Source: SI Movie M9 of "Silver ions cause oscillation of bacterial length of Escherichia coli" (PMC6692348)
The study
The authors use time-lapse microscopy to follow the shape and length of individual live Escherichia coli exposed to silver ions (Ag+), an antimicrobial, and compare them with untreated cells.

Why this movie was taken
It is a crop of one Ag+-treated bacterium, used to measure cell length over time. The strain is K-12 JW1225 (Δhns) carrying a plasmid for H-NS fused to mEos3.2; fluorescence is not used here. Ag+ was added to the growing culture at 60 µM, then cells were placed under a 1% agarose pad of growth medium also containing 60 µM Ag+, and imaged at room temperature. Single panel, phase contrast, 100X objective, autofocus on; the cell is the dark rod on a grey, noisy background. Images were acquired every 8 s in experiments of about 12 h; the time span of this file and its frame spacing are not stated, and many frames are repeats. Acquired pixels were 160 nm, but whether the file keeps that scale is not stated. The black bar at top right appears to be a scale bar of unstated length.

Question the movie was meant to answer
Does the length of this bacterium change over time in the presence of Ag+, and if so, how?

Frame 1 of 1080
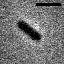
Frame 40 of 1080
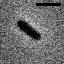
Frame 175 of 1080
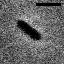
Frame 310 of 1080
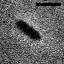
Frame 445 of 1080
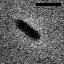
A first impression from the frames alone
Growth is already stopped at the start, but contraction begins abruptly much later. Seen in frames: no elongation occurs from the first frame, yet length stays on a plateau for roughly 480 frames. It then falls by about 10% by about frame 640, slows, and flattens after about frame 890. Inference: growth arrest and mechanical failure are separate events with different delays. A latent period followed by a fast-then-saturating fall suggests a threshold, such as exhaustion of ATP for ion pumping or a permeability failure after Ag+ has saturated thiols; continuous slow leakage from the start should shorten the cell from the start. Pure osmotic water loss takes seconds, so a slower process must set the pace. The delay is about 5 h only if the file spans about 12 h, which is not stated.

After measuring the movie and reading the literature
Silver-treated bacterium stays steady, then suddenly shrinks
A bacterium in silver ions kept almost the same length for about five hours, then shortened by about a tenth in two hours while the bright optical rim around it began to fade, which suggests, but does not prove, that it began losing its contents then rather than from the start.

Under silver, a cell could shrink slowly from the start, or hold its size and then give way. This cell does the second. Its length stays near 28 pixels (about 4.5 µm) to about frame 460, falls by about 10% by frame 640, then creeps down to 23.7 pixels. A two-break fit clearly beats a line or an exponential decline from frame 1. With the movie legends and the parent movie's time stamp, onset is near 5.1 h. The reader's observation stands, apart from a 2% early rise and an end that is not quite flat.

It is not an edge effect, because width changes by only about a ninth as much. It is not a field event either: in M2, two of six usable cells shorten, from about 300 and 420 min, three others do not shorten lastingly and one grows.

What must be said first about cause is that nothing here measures permeability, voltage, ATP or viability. The only extra evidence is the bright phase-contrast rim. All three cells that shorten by more than 10% (M9, M8, M2 cell c) lose about half or more of it; all four without such shortening (M7; M2 d, f, g) keep most of it. Timing is less tidy. Rim and length break together in M9 and M8, but in cell c the rim fades about 160 min before the cell shortens. A surviving cell in M11 shortens 4% with a steady rim, and M2 cell e drops 9% from its peak with little rim loss.

I infer that the larger shortening reflects loss of contents and turgor after a delay. LL-37 gives a precedent: growth slows, cells permeabilise after variable lags, and shortening coincides with it. Cell c leaves room for a leak or energy failure that precedes contraction.

The reader's interpretation is partly supported. Suppressed growth and contraction are separated in time in three cells. But a neighbour with a similar plateau later grows, so the plateau is not permanent arrest, and a threshold is not shown, since random failure at constant hazard gives the same trace.

The paper plots this curve in Fig. 2B and M8 in Fig. 2A; Fig. 1 shows cells that drop and recover, which warns against reading every drop as failure. It explains shrinkage by damage exceeding removal. The finding is therefore in the source. Only the rim loss, in three cells, is left, and it needs many more cells and a dye.

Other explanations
1. Energy exhaustion or failed ion pumping, membrane intact at first, leak later (~20%). For: cell c, where optical loss begins long before shortening. Against: nothing tests it; may be upstream of the leading explanation.
2. Net breakdown of cell components, as in the paper's predator-prey model (~13%). For: model gives step-wise shrinkage; gradual rim loss in cell c; 4% shortening without rim loss in M11. Against: M8's rim mostly collapses within about 80 frames.
3. Focus, illumination or threshold artefact (~4%). For: background dims, display clips black, edges soften late. Against: width nearly constant, neighbours d and g keep rim and onsets differ between cells in one field.
4. Photodamage or pad drying (~3%). For: 8 s imaging for 12 h. Against: paper's control grew, though that lasted 6 h; a treated neighbour regrew.
A threshold is untested: a random failure with constant hazard also gives a flat line and then a break. Separate timing of arrest and contraction is shown in 3 cells; separate causes are not.

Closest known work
Nearest opened paper apart from the source: PMC5509375 (passages). LL-37 on single E. coli: growth slows or halts first, periplasmic GFP is lost after variable lags (2-50 min), and shortening coincides with outer- and then cytoplasmic-membrane permeabilisation. Same: sequence, length read-out, cell-to-cell lag. Different: peptide not silver, minutes not hours, dyes present.
PMC6692348 (source, opened): same cell, same length curve.
PMC13420454 (preprint, passages): class I antimicrobial peptides give abrupt shrinkage near growth arrest, mainly with inner-membrane permeabilisation; class II delayed or absent.
PMC13340094 and PMC8281304: silver action on E. coli; not opened, abstract openings only.
Left as new: only that rim loss accompanies shortening above 10% under silver, in 3 of 3 cells measured.

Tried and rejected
- Decline from frame 1: rejected by model comparison.
- Duplicate or spliced frames: none among kept frames.
- Edge shift from lower contrast: width changes by about a ninth of the length change.
- Field-wide event: rejected, cells in M2 differ.
- Simultaneous rim and length break as a rule: dropped, cell c contradicts it.
- 'Shrinkage is a label-free time of death' (my earlier wording): dropped, no viability test.
- Pre-onset swelling: fitted width also rises in M7, which never shrinks, and clipping may cause it.
- M8's brief lengthening to ~26 px at frames ~295-325: one cell changing shape, not pursued.
- A first M2 refit with position and size limits stuck at its starting values; its M2 numbers are discarded and were replaced by a check. A check measured M2 rims against a distant background, which uneven lighting biases; a check uses local background.
- Cell b in M2 could not be fitted. Clumped cells were not measured.

